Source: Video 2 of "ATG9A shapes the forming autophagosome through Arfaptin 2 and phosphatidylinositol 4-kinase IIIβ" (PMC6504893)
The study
The authors study ATG9A, a multispanning membrane protein essential for autophagy, in human HEK293 cells. They ask what ATG9A-positive membranes contain and carry when autophagy is induced by amino acid starvation, including proteins and the lipid PI4P.

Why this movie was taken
It follows a PI4P reporter and ATG9A together in living cells. HEK293 cells stably expressing mRFP-ATG9A (red, ATG9A) were transfected with GFP-P4MX2 (green, a biosensor that binds PI4P), placed in Earle's saline (amino acid starvation) and imaged live at 37°C on an Airyscan confocal microscope with a 63× objective. The legend gives 1 s per frame over 1 min 50 s; the file has 120 frames, so the match is not exact. No clock is printed. The first frame shows green and red, the last only red; the channels may be shown one after another, in which case time restarts. A scale bar is drawn, but its length is not stated.

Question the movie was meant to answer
In starved cells, where is the PI4P reporter relative to ATG9A, and how do the two signals behave over time?

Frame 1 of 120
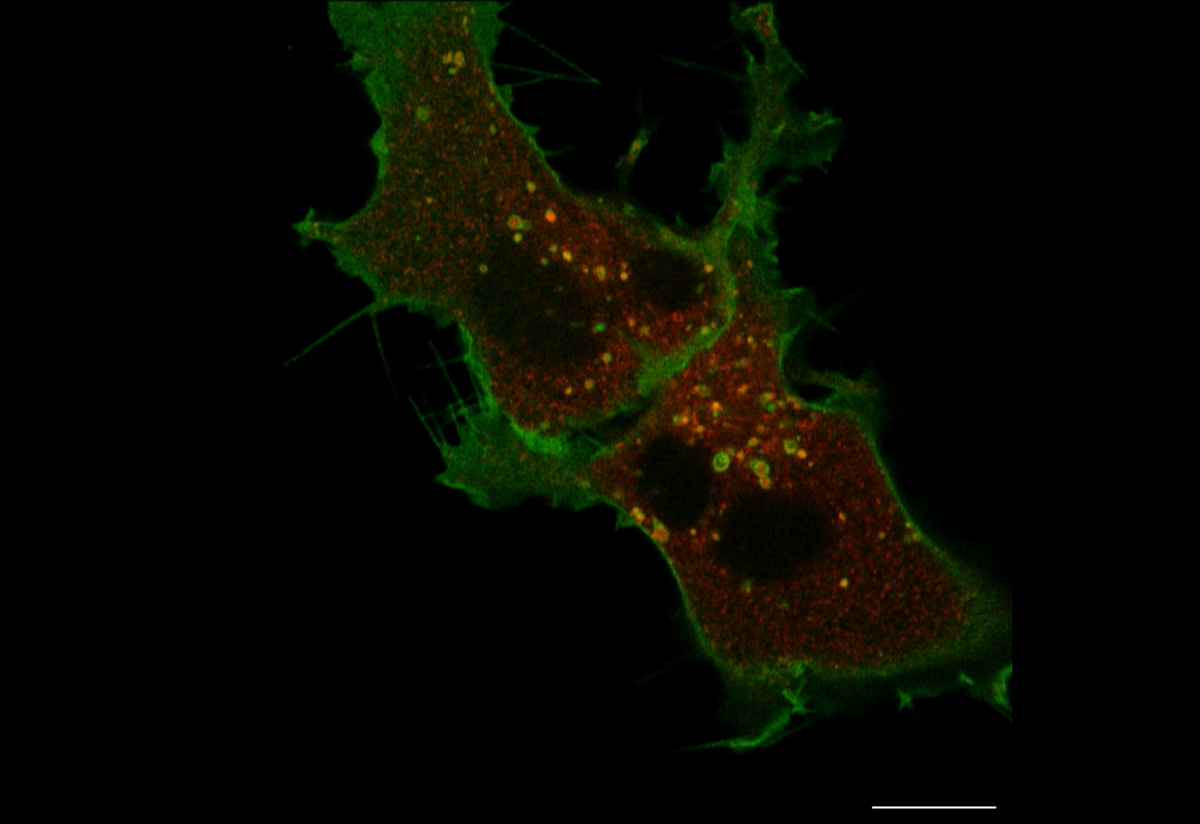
These starved HEK293 cells hold PI4P in two main places, the cell surface and a set of internal compartments, and ATG9A shares mainly the internal ones. ATG9A spans the membrane and, as known from other work, cycles between the trans-Golgi, endosomes and small vesicles that help start autophagosomes when amino acids run out. PI4P is made on the cytosolic face of membranes by PI4-kinases and recruits effector proteins; GFP-P4MX2 binds it there, so its brightness reports accessible PI4P, not kinase activity.

P4MX2 outlines the plasma membrane, including filopodia and the border between neighbouring cells. ATG9A instead fills the cytoplasm with fine puncta, probably small vesicles, and is largely absent from the dark nuclear areas. Most of these puncta show little P4MX2, but many larger round bodies, crowded near the nuclei, carry both. The largest have a P4MX2 rim with ATG9A on or within it, as expected for PI4P on a limiting membrane. They are probably late endosomes or lysosomes, though autophagic structures are possible without a further marker.

A single frame cannot separate shared membrane from close neighbours. The movie tests whether the two signals travel together, and whether PI4P appears or fades on ATG9A compartments.

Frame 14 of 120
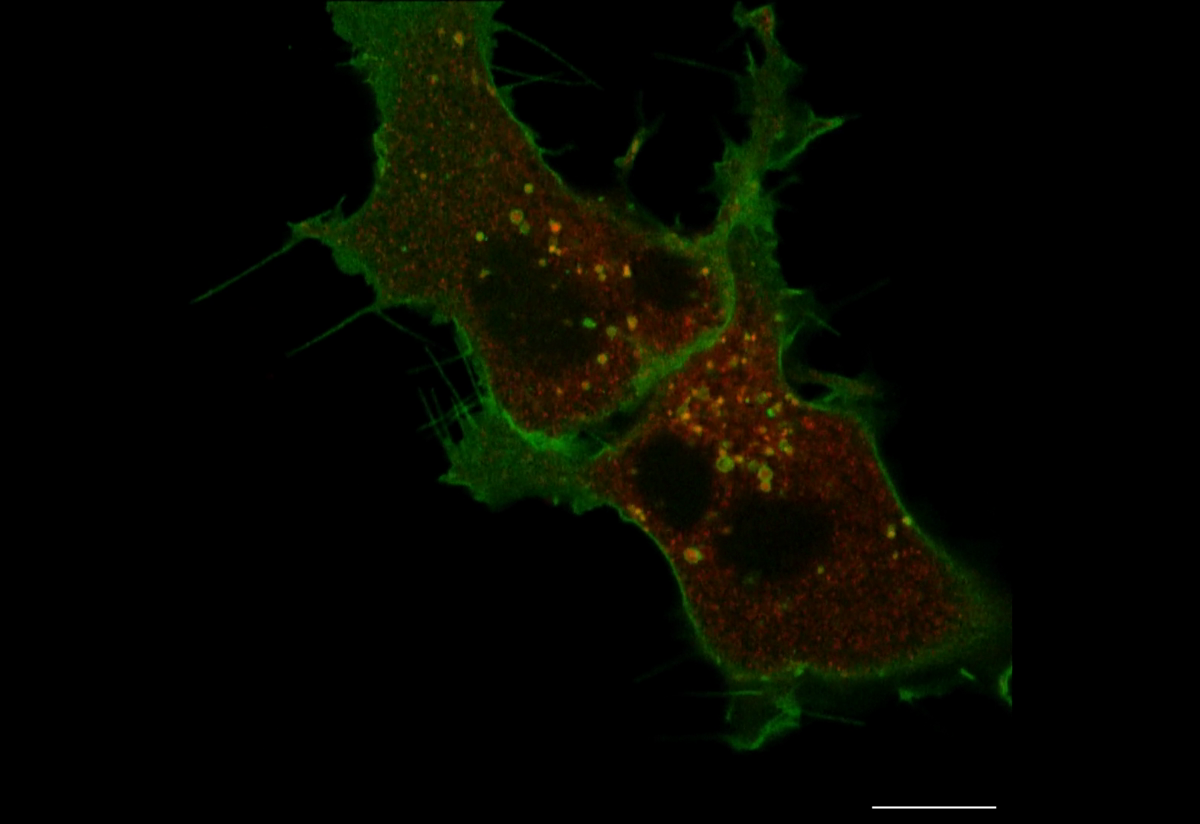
Several of the compartments carrying both PI4P and ATG9A move while keeping both signals, which favours shared membrane over chance overlap. Over these roughly 13 s, a large double-positive body at the lower cell's edge glides away from the plasma membrane toward the interior, roughly doubling its distance from the edge, with P4MX2 and ATG9A staying together. In the upper cell, a small double-positive body beside a larger ring stays put for about nine seconds, then makes a steady run along the edge of the large nucleus over the last four seconds. Such stop-and-go movement is probably motor-driven transport along microtubules, although neither motors nor tracks are labelled. The biggest rims near the lower cell's nuclei merely jostle, perhaps because they are tethered or crowded.

The association is not universal. One body beside the upper nucleus stays rich in P4MX2 with little ATG9A, while an ATG9A-rich patch in the lower cell, beyond the cluster of rims, shows almost no P4MX2 and holds its place throughout. No compartment clearly gains or loses PI4P, so its turnover is balanced or slow on this timescale.

At the surface, a P4MX2-lined filopodium swings out and lengthens, or enters the focal plane.

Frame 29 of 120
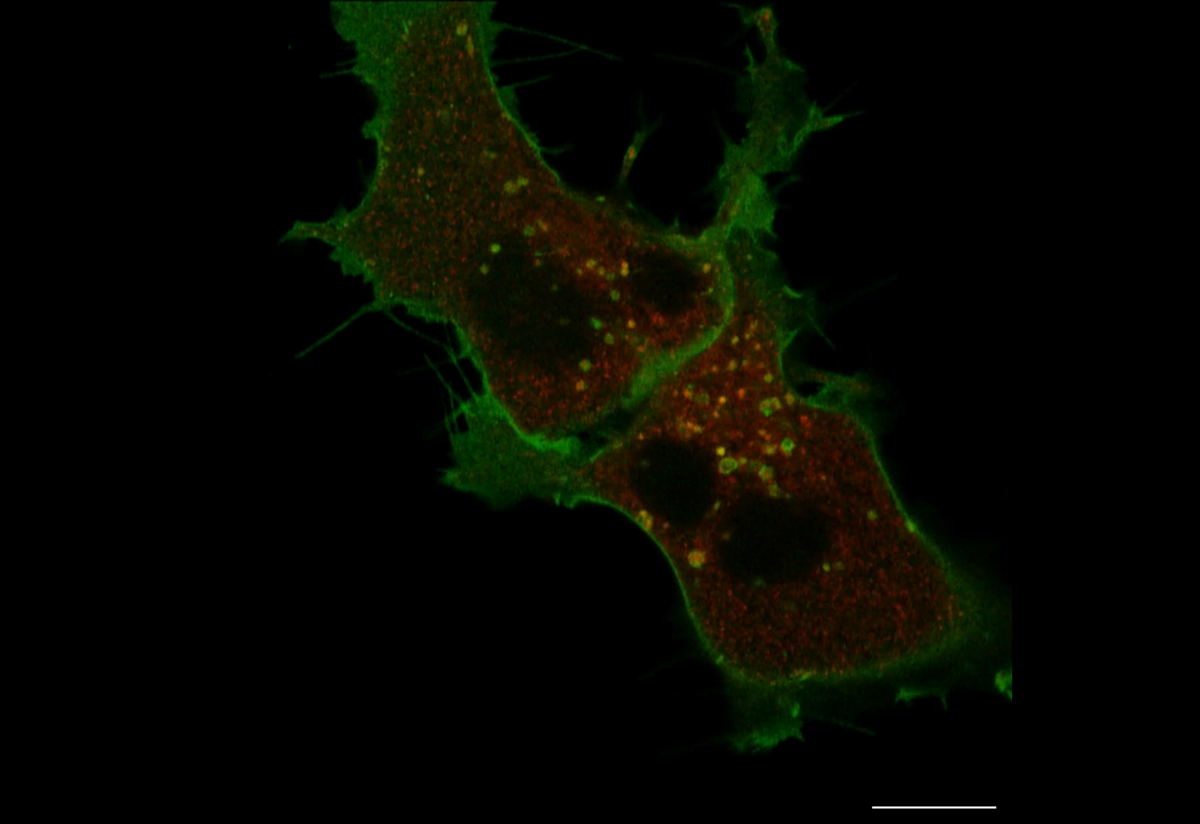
The compartments carrying both PI4P and ATG9A keep rearranging, and neighbours that looked associated turn out to be separate organelles. Above the upper cell's large nucleus, a body with an ATG9A-rich interior moves away from an adjacent P4MX2 ring over a few seconds and ends beside a smaller double-positive body. The ring stays behind, with little ATG9A. The new pair blurs as it meets, so docking or fusion is possible but not shown; the bodies may simply have left the focal plane together. The small double-positive body that ran along this nucleus stops, pauses for about ten seconds, then heads back the way it came, still carrying both signals. Such a reversal fits transport by opposing motors on one track, although neither is labelled. The large double-positive body near the lower cell's edge now barely shifts, consistent with intermittent transport.

In the lower cell's cluster, P4MX2 rims soften and partly clear again together with fine detail across the field, so this mostly reflects image sharpness rather than PI4P loss and gain. The P4MX2-rich, ATG9A-poor body beside the upper nucleus persists, so PI4P does not depend simply on how much ATG9A a membrane holds.

At the surface, the longest filopodium shortens and disappears, by retraction or by leaving focus.

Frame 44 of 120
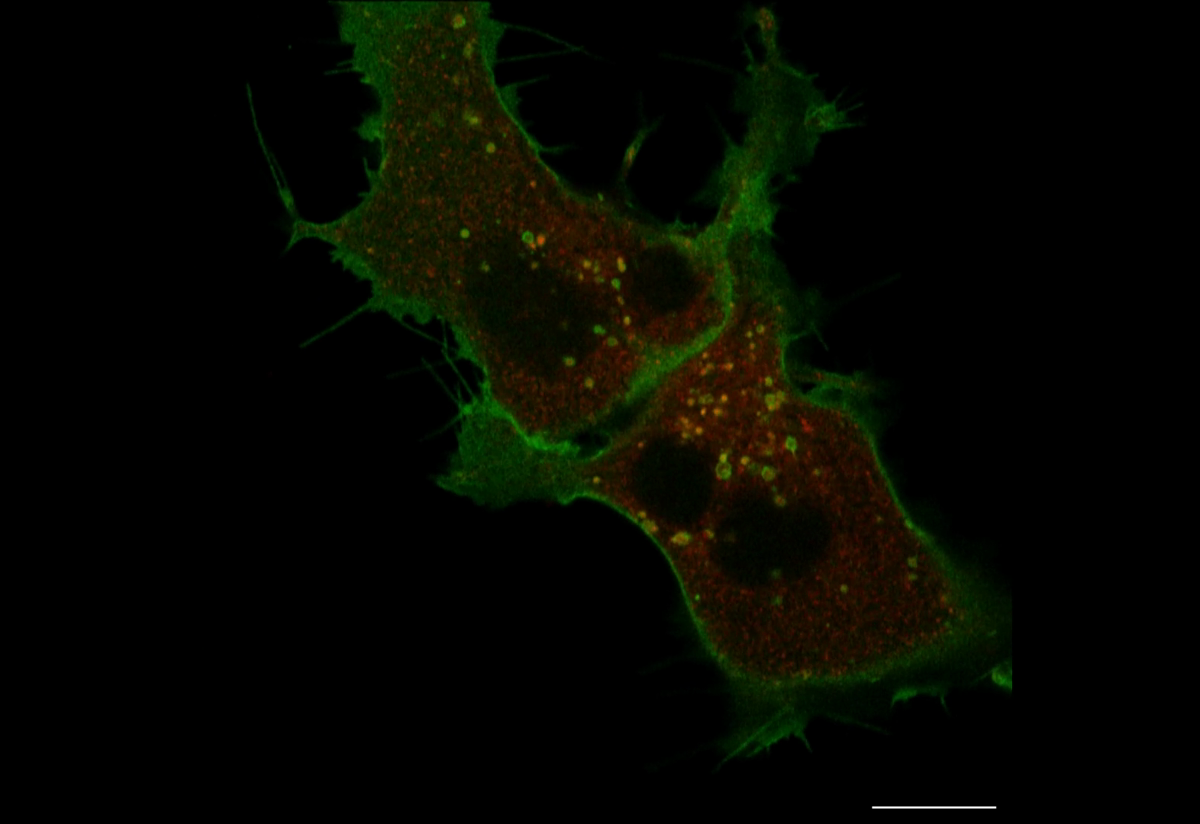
The small double-positive body that ran along the upper cell's large nucleus earlier now runs a second time, so PI4P-bearing organelles can shuttle back and forth. It finishes drifting back, rests for several seconds beside the P4MX2 ring, then moves briskly away again from about 40 s, carrying P4MX2 with a weaker ATG9A signal than at the start; some of that weakening is expected from mRFP bleaching. The P4MX2-rich, ATG9A-poor body on the nucleus's other flank hardly moves. The repeated run again suggests intermittent, bidirectional motor transport.

Above the same nucleus, P4MX2 becomes a clear rim on one body within about five seconds and stays clear. Close beside it, an ATG9A-rich body with little P4MX2 brightens about twofold in roughly three seconds and then lies against the ring. The rim could reflect local PI4P gain or a rise into focus; the neighbour could have risen into focus or gathered ATG9A vesicles, but no transfer between them is visible.

The large double-positive body near the lower cell's edge no longer moves inward; it slides alongside the plasma membrane toward the smaller nucleus and ends elongated, still carrying both signals. It may be deforming, or overlapping another organelle.

At the upper cell's side projection, a long P4MX2-lined filopodium comes into view quickly, so it more likely swung into the focal plane than grew.

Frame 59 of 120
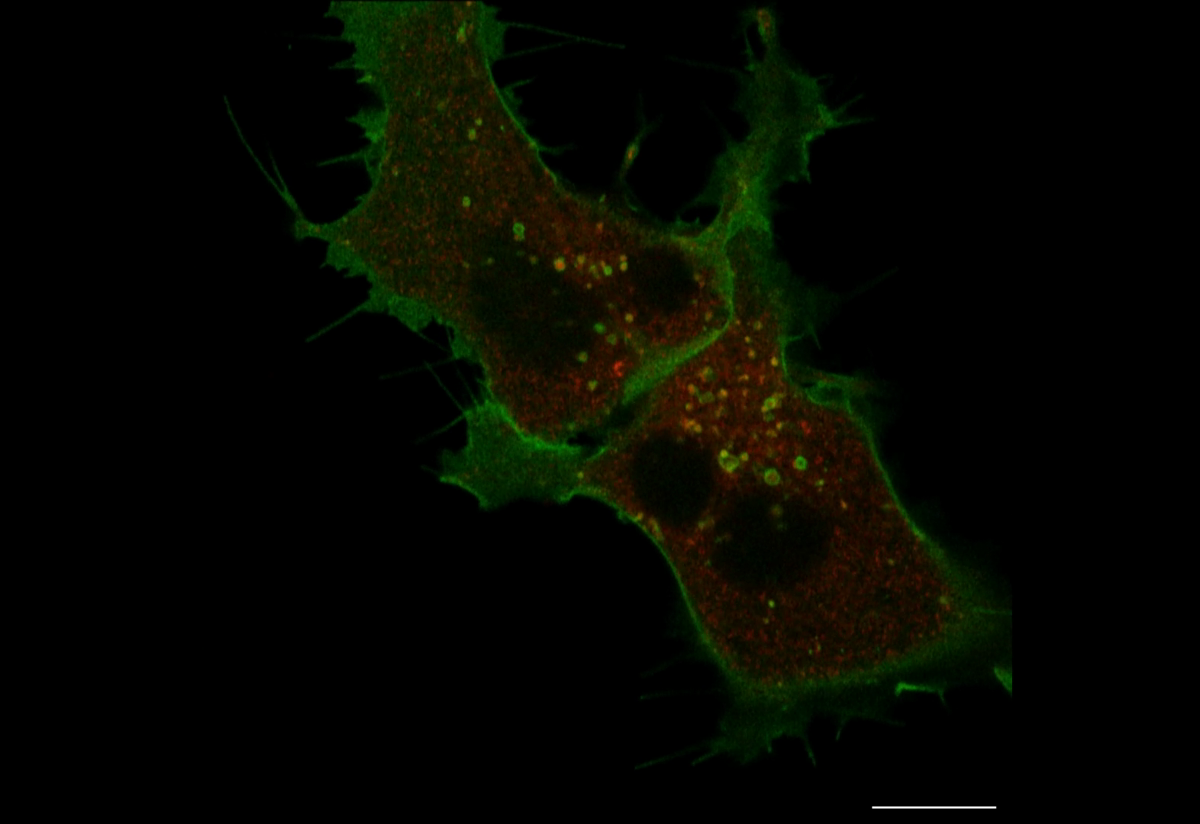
Compartments carrying ATG9A and PI4P in the starved cells meet and part without becoming alike. Above the upper cell's large nucleus, the ATG9A-rich body leaves the P4MX2 ring within about five seconds and glides toward the cluster between the dark areas. The ring shifts slightly the other way, still poor in ATG9A. This favours brief contact over fusion, though small exchanges would go unseen. The departing body later shows a thin P4MX2 edge, from PI4P on its own membrane or a small neighbour against it.

Near the border between the cells, a diffuse ATG9A patch in the upper cell resolves at about 52 s into a small ring with almost no P4MX2, which then opens into a curl and persists to the end of this interval. Larger ATG9A membranes can therefore have little accessible PI4P. It may be a vesicle cluster, a recycling tubule or an autophagic membrane, assembled there or entering focus. The ATG9A-rich patch in the lower cell is likewise still free of P4MX2, and has been since the start.

In the lower cell, small double-positive bodies gather against a large rim, suggesting docking. The large double-positive body near the edge moves into the gap between the two nuclei within about four seconds, then dims there, probably by leaving focus.

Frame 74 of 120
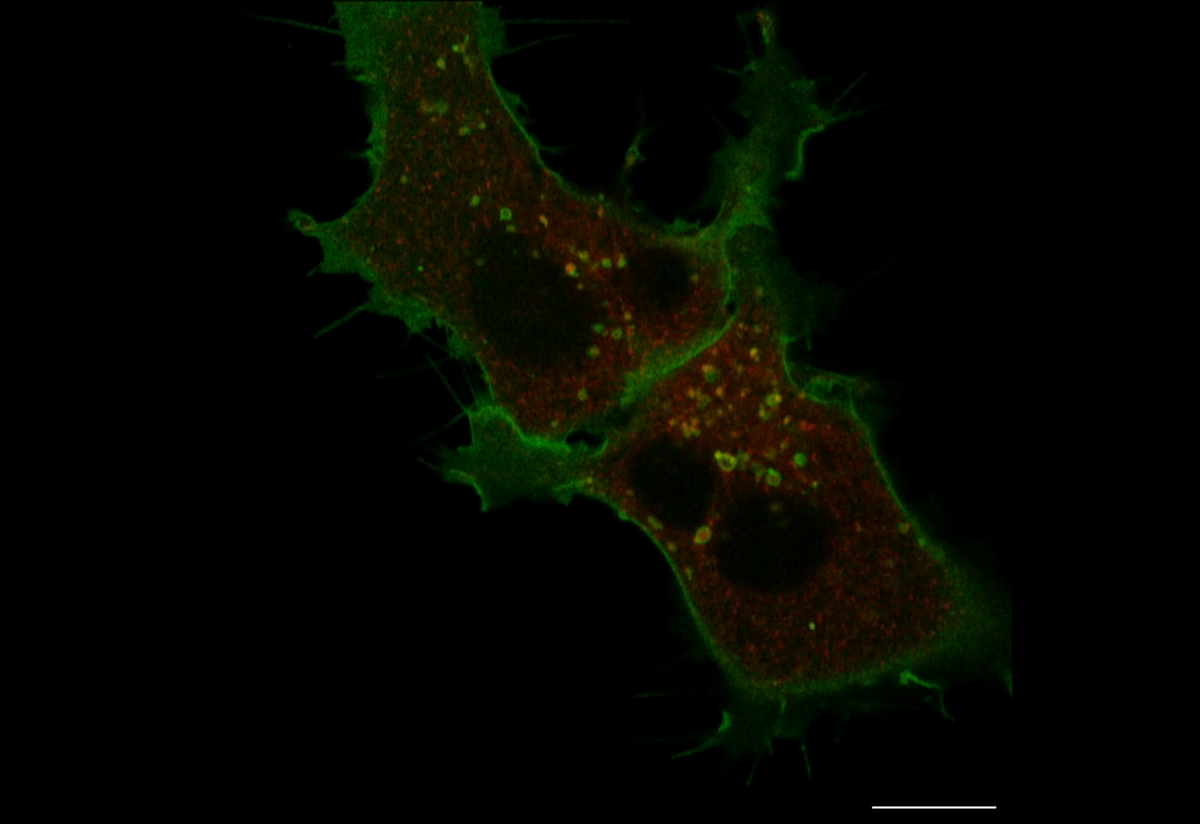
ATG9A can gather on a larger membrane and leave again within seconds without that membrane visibly acquiring PI4P. The ATG9A-rich curl near the cell border stays almost free of P4MX2, becomes compact after about five seconds, and is gone a few seconds later, having lasted about 12 s as a ring or curl. It could have broken into vesicles, been carried off or left the focal plane; nothing shows it maturing into a P4MX2-rimmed body.

In the lower cell, a large body between the two nuclei sharpens over several seconds into a P4MX2 rim enclosing ATG9A signal. It comes up where the large double-positive body from the cell's edge had stopped and dimmed, so it is most likely that organelle rising back into focus, with both markers retained. Small bodies still cling to the neighbouring large rim, without clear fusion.

At the upper cell's side projection, the long P4MX2-lined filopodium sweeps through a wide arc about its base, then disappears by about ten seconds. This supports the earlier reading that it swung into view. Pivoting at the base, perhaps actin-driven, or fluid drag could move it.

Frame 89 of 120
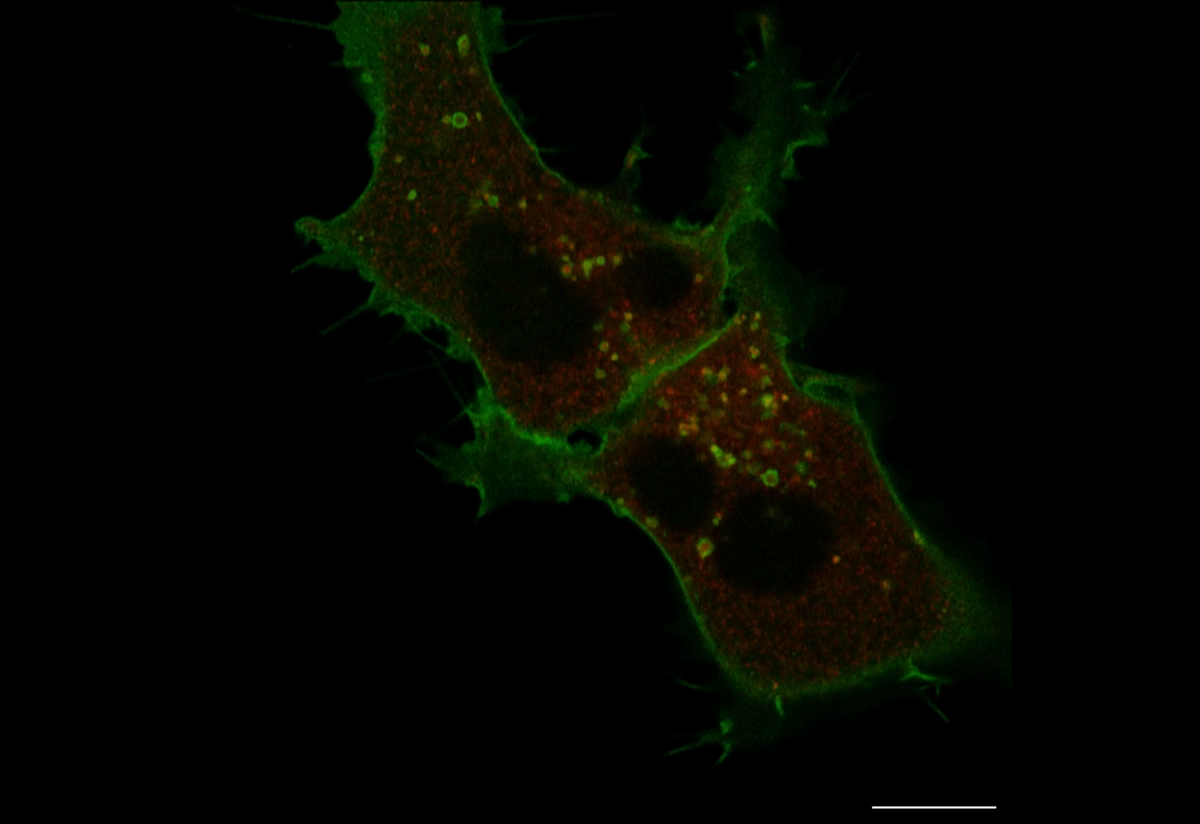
The PI4P-bearing compartments keep meeting and regrouping, and the P4MX2 ring above the upper cell's large nucleus exchanges one neighbour for another. A small double-positive body that had clung to the ring glides away along the nucleus, while a different, larger double-positive body comes to lie against its other side within about three seconds. The two stay side by side for several seconds, become a blurred cluster, then fade by the end. Tethering or docking is plausible, but the blur hides whether they fused, separated or left focus.

Farther along the upper cell, toward its broad extension, a large P4MX2 rim becomes distinct between about five and seven seconds and then persists. Its rim carries little obvious ATG9A, although smaller ATG9A-containing bodies lie close by. Fainter bodies were already in this area, so rising into focus or fusion among them is as likely as new PI4P synthesis.

In the lower cell, the double-positive body between the nuclei shifts slightly but keeps both signals. Nearer the cell border, an ATG9A-rich patch with almost no P4MX2 comes into view at about eight seconds and stays in place, whereas the earlier patch beyond the rims fades. ATG9A-rich, PI4P-poor membranes are therefore not confined to the upper cell's short-lived curl.

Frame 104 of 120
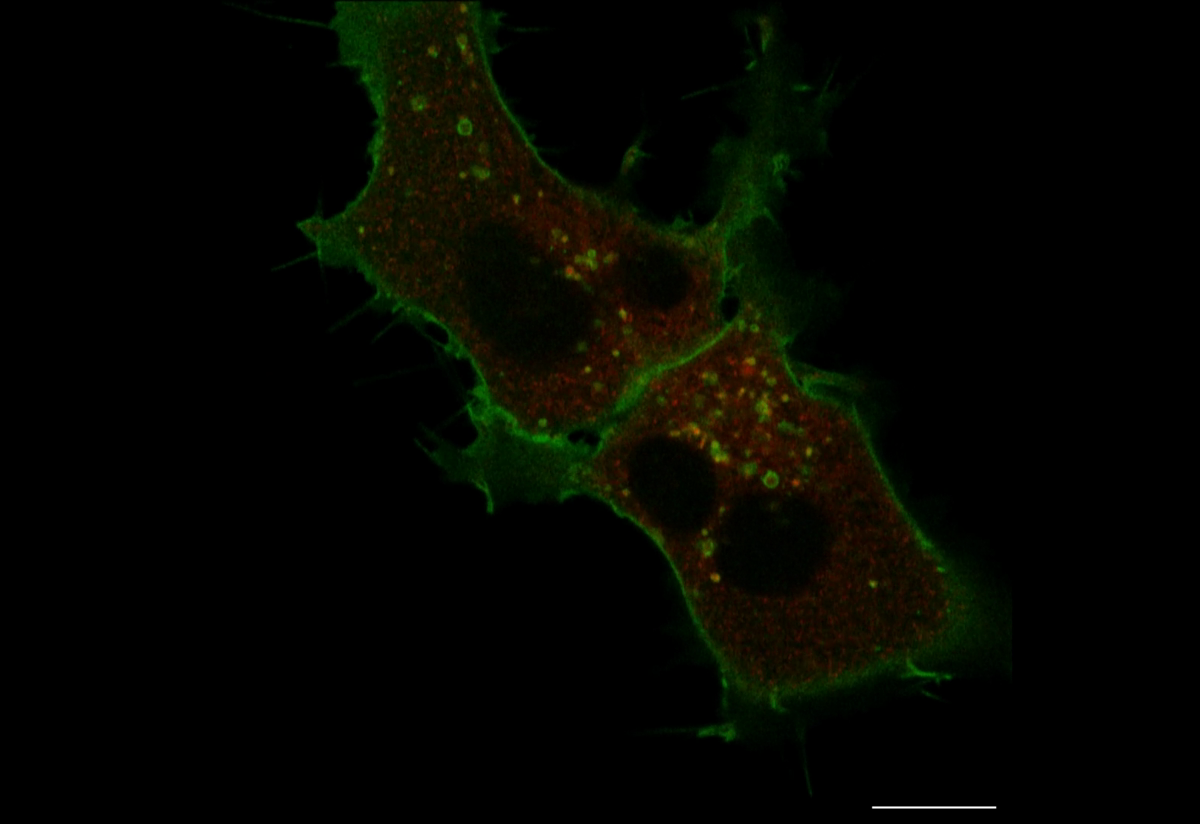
Large PI4P-bearing compartments come close together and separate while keeping distinct identities. In the upper cell's broad extension, a second large P4MX2 rim appears beside the first within about two seconds. They never touch: a gap of about half a ring's width, bridged at times by a small body, widens to nearly two ring widths by the end, while the second one loses its sharp rim. Its sudden arrival and later blur suggest that it entered and then drifted out of focus.

Above the large nucleus, the blurred cluster sharpens into a chain of P4MX2- and ATG9A-bearing bodies, so its earlier fading was probably loss of focus rather than loss of PI4P. It then thins to a pair, and what remains moves away from the nucleus and blurs again.

Between the lower cell's nuclei, an ATG9A-rich tail extends from the double-positive body at about five seconds. A few seconds later a small ATG9A-rich body, also carrying some P4MX2, brightens near where the tail had reached, and it lies separate by the end. Budding fits this order, though a passing body is not excluded; the larger body keeps P4MX2 and some ATG9A, though its rim is less distinct. The ATG9A-rich, P4MX2-poor patch near the cell border stays in place.

